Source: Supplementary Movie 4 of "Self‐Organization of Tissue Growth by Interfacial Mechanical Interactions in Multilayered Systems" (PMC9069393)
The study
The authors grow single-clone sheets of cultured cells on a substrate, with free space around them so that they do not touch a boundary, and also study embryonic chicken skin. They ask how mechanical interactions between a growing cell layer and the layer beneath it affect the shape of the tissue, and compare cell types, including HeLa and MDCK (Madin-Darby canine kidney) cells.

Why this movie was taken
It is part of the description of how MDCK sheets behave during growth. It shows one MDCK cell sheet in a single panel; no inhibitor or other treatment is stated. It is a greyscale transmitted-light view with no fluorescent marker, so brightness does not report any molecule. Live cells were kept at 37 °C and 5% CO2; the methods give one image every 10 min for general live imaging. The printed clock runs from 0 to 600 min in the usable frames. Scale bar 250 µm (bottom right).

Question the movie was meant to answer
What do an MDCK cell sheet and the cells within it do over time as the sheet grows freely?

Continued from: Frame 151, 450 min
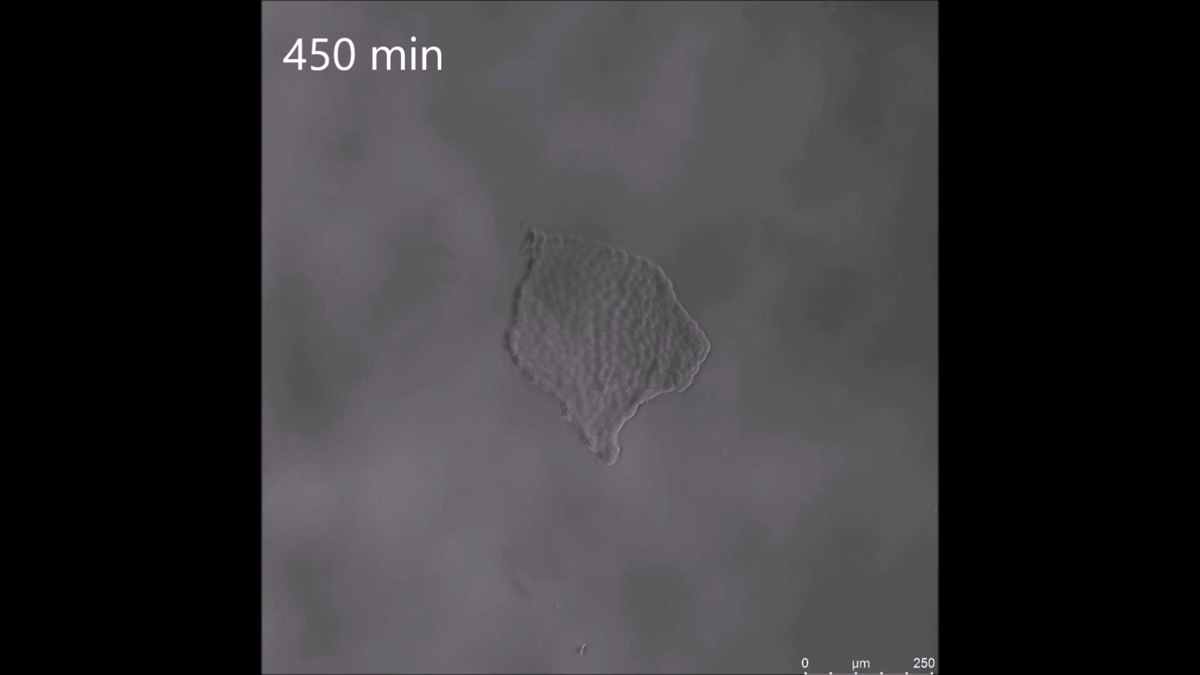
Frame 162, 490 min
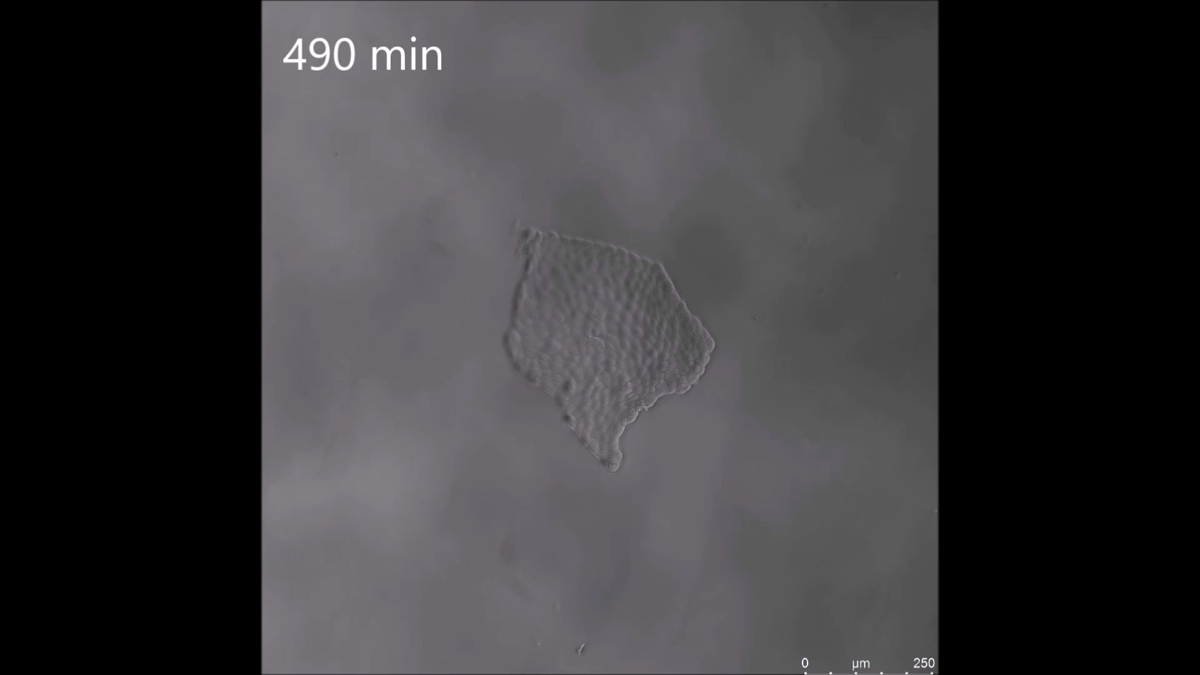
The sheet is becoming a polygon, probably because a few gripping corners stretch the margin taut between them, while its interior still streams toward the right lobe, slowing from about 35 to 26 µm/h in the middle. At the upper right, the formerly rounded edge sharpens into a distinct corner, with nearly straight margins on either side. Edge tension between local anchors would explain this, though outward crawling by that group of cells would too. The upper-left corner, finger and right corner each gain only about 10–15 µm, so the upper-left site no longer clearly leads. The left bulge holds.

The finger's left flank also straightens, while its opposite margin stays concave but creeps outward with small scallops, perhaps as individual edge cells begin to protrude.

The knob on the left flank stays attached as a dark, rounded spot, and a second spot of about one cell's size darkens just inside the sheet by about 480 min. They could be cells rounding for division or extrusion, or debris; neither outcome is visible. A fine curved line appears inside from 470 min and travels with the cells around it, so it belongs to the tissue, possibly as a fold, but the layer remains continuous.

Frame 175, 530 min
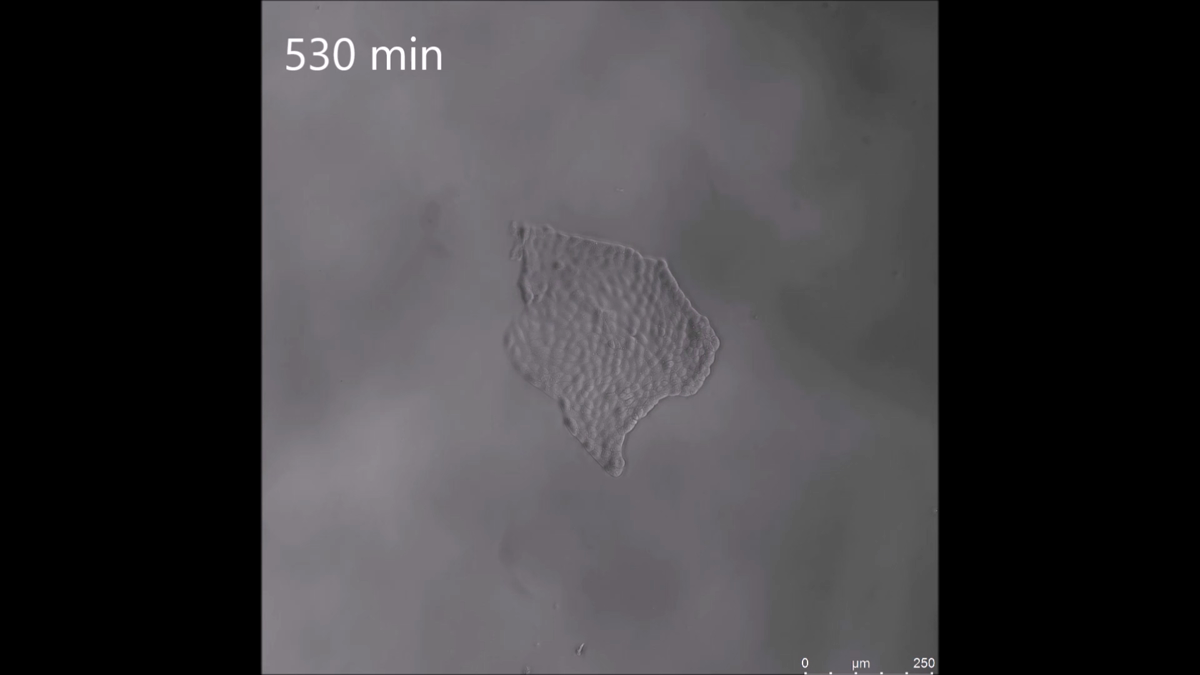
The interior stream is turning from straight flow into rotation: cells in the middle still move toward the right lobe at about 23 µm/h, but those above drift up toward the top margin and those below drift down toward the finger. The flow is probably being deflected as cells press against the slow right margin.

On the left, around 520 min, a U-shaped line appears just inside the margin below the upper-left corner, and by 530 min it joins a sharp notch where the edge has drawn inward by about 15–20 µm. Tissue moving away from this margin would pull in a weakly gripping stretch of it; a buckled or briefly lifted strip of cells is also possible, and focus may contribute.

The finger and the upper-left, upper-right and right corners each gain about 10 µm, and the blunter corner below the right one swells by perhaps 20 µm. Beside the finger, the bay's scallops smooth into a concave edge, so they did not become separate protrusions. The finger's left flank gains a step where cells behind may be lagging.

The dark spot inside the sheet splits into two lobes at 500 min and then becomes two adjoining bodies that flatten by 530 min. That is what a rounded cell completing division would look like, so it probably divided. The interior remains a continuous cobblestone, crossed by a longer fine crease.

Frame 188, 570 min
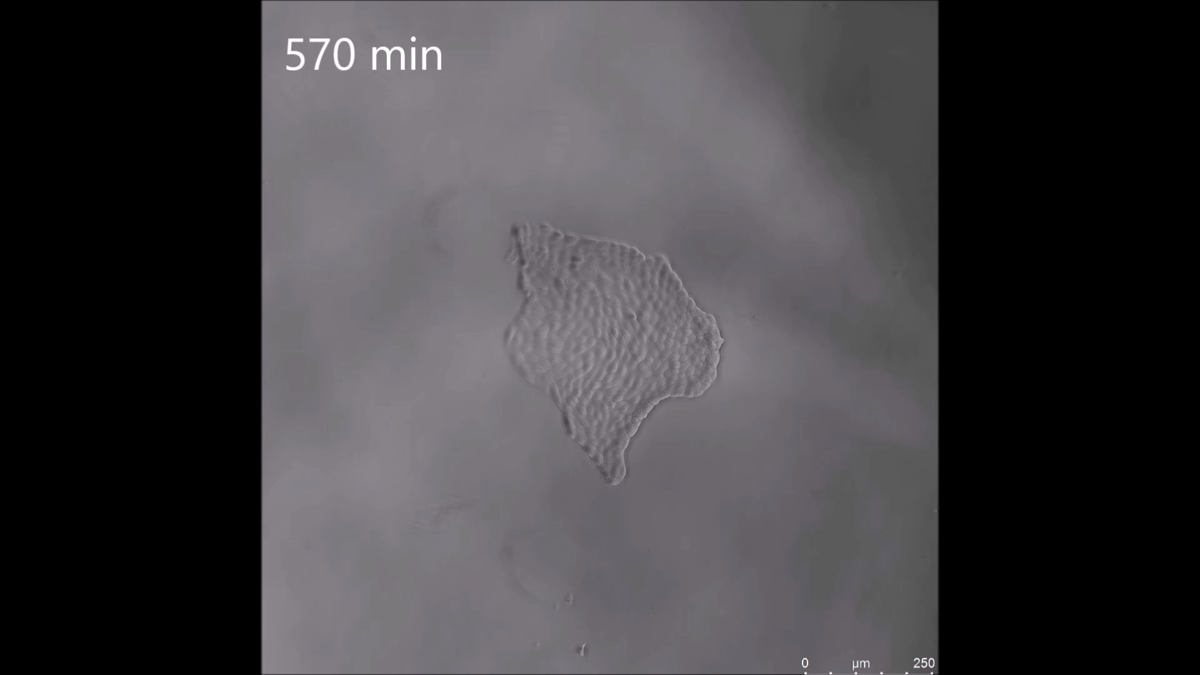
The interior flow now curls into a clockwise swirl. Cells in the left half, which had been streaming toward the right lobe, turn and move up toward the top margin at about 27 µm/h on average, while cells on the right still drift outward slowly and those above the finger begin to move back left. Rotation of this kind needs cells to keep matching their neighbours' direction; in other MDCK sheets expanding freely, large vortices also form [PMC7498264], though in much larger tissues. The curved rows of cells that bend toward the finger follow this swirl, so they are not evidence of stretching alone.

At the edge, outward pulling remains patchy: the finger gains roughly 15 µm in 40 min while the upper-left corner stalls. The right corner and the blunter corner below it each gain about 10 µm, merging into one broad, rounded lobe. The margin between lobe and finger stays a smooth, concave arc, as a tensed edge held between two advancing regions would.

On the left, the U-shaped line fades soon after 540 min and the notch becomes shallower by 570 min, with no hole or loose flap, so the edge was drawn in or folded briefly rather than detached. A tiny point appears on the right lobe only at 570 min, perhaps an edge-cell protrusion or debris. The long crease inside is lost.

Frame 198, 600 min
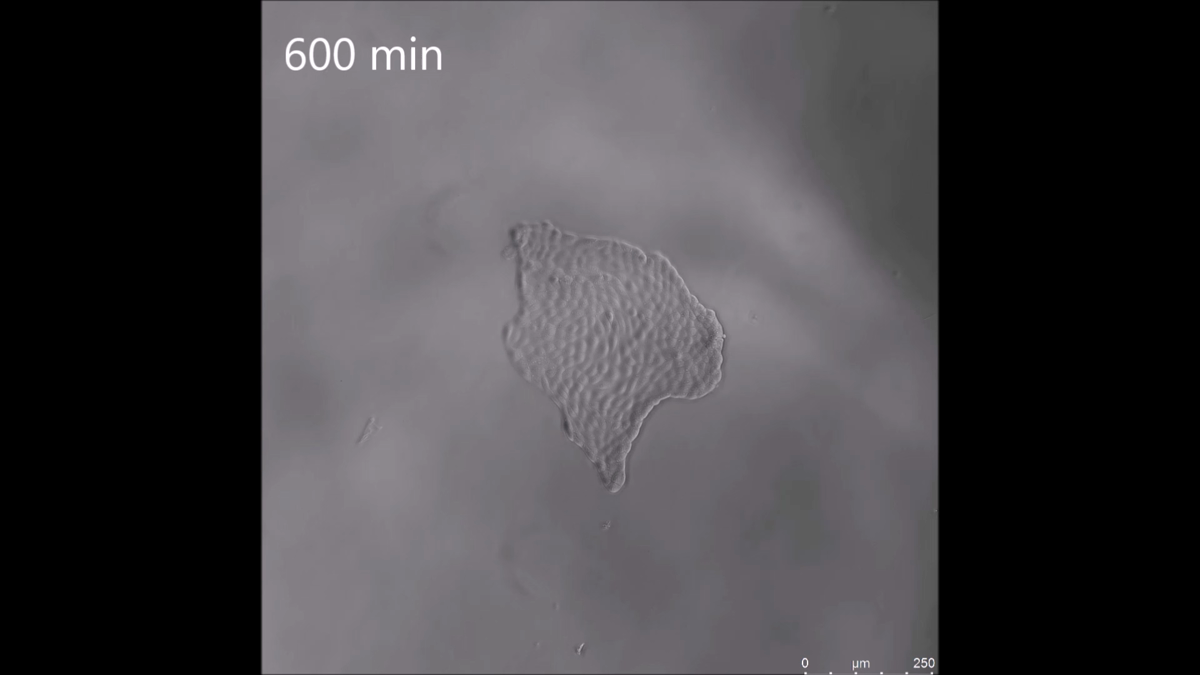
A clockwise swirl now occupies much of the sheet. Cells in the left half move up and toward the left margin at about 30 µm/h, those above the finger move left, and those in the right lobe hardly follow. The finger's edge cells nevertheless carry its tip forward about 15 µm in 30 min, so the tissue at its base is being stretched between the advancing tip and the cells turning away. Edge and interior are thus moving independently, though still joined.

The right lobe creeps out by only a few micrometres, and a dark groove separates its rim of small cells from the tissue behind, perhaps a fold left by crowding there. The arc between lobe and finger stays concave, as a tensed edge would. On the left, the notch flattens further. The upper-left corner rounds into a small clump without clear advance, perhaps as cells bunch there. The point on the right lobe persists as a tiny bead, so debris or a rounded protrusion seems likelier than the start of a finger.

Over 10 h, a rounded colony has become an angular, still-continuous sheet about 560 µm along its longest axis, with an interior that streamed one way, reversed and then swirled. Even growth alone would not produce this; uneven crawling and edge tension probably reshaped it, with division adding cells. No cell escaped.

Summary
An epithelial sheet can change shape when edge cells crawl outward, cell junctions transmit their pull, and margin tension restrains neighbours; those forces are inferred here. At 0 min this MDCK colony was compact and mostly rounded, about 320 µm across, with one nearly straight side between two corners. The outline barely moved for 40 min. The lower corner then advanced, became a short finger by 220 min, and reached roughly 165 µm beyond its starting position by 600 min, averaging about 16 µm/h. The opposite corner of the straight side swelled into a lobe by 300 min, and the margin between them became a concave bay. An upper-left corner appeared by 380 min and an upper-right corner by 490 min, making the sheet polygonal. By 600 min it was angular, still continuous, and about 560 µm along its longest axis.

Inside, the cells moved collectively and often faster than the edge. The central tissue streamed toward the left margin, fastest near 160 min (about 29 µm/h), stopped near 265 min, and streamed back toward the right lobe at up to 40 µm/h around 390 min. From about 530 min it turned into a clockwise swirl. Cells crowded on the left and then spread again, while others crowded behind the right margin.

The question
The movie answers it well for motion and shape. The sheet spreads freely but unevenly, losing its rounded outline while staying cohesive (0, 60, 300, 490 and 600 min). Cells within it do not simply move outward: they stream together, reverse and swirl (160, 390 and 570 min), while the finger advances on its own course. The answer is weaker for cell fate. A few cells rounded and split in two (clearest at 500 min, also 260 min) and probably divided, but without a nuclear marker they cannot be counted, and no extrusion was confirmed. Force, substrate grip and any effect of the layer below were not measured.

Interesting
First, the stream reversed after cells had crowded at a margin that barely moved, then became a swirl. Crowding may push back on the cells or make them repolarise. Confidence is high for the reversal, low for cause. Larger freely expanding MDCK sheets form vortices too [PMC7498264]. Traction imaging, with and without weakened junctions, would test it.

Second, the finger and right lobe both grew from corners already present at 0 min. Early edge geometry may favour leader behaviour; in other MDCK sheets, pulling by followers selects leaders [PMC6110746]. Confidence is moderate for the link, low for cause. Patterned colonies with or without corners would test it.

Third, the sheet's area rose about 1.8-fold: about 1.2-fold in the first 5 h and nearly 1.5-fold in the last 5 h. With an 18–24 h cycle, assumed here, division alone would give about 1.2-fold in each half, so spreading probably took over late. The relief spacing, roughly 20 µm, changed little, which would instead suggest more cells; freely growing MDCK colonies have been reported to keep a constant density at first [PMC9943890]. Confidence is moderate for the late acceleration and low for its cause. Nuclear tracking, with and without blocked division, would separate these.

Fourth, the upper-left corner formed where a rounded body had come to lie against the edge by 140 min. It may have offered grip, or the match may be chance; confidence is low with one case. Placing adhesive or inert beads beside colony edges would test it.

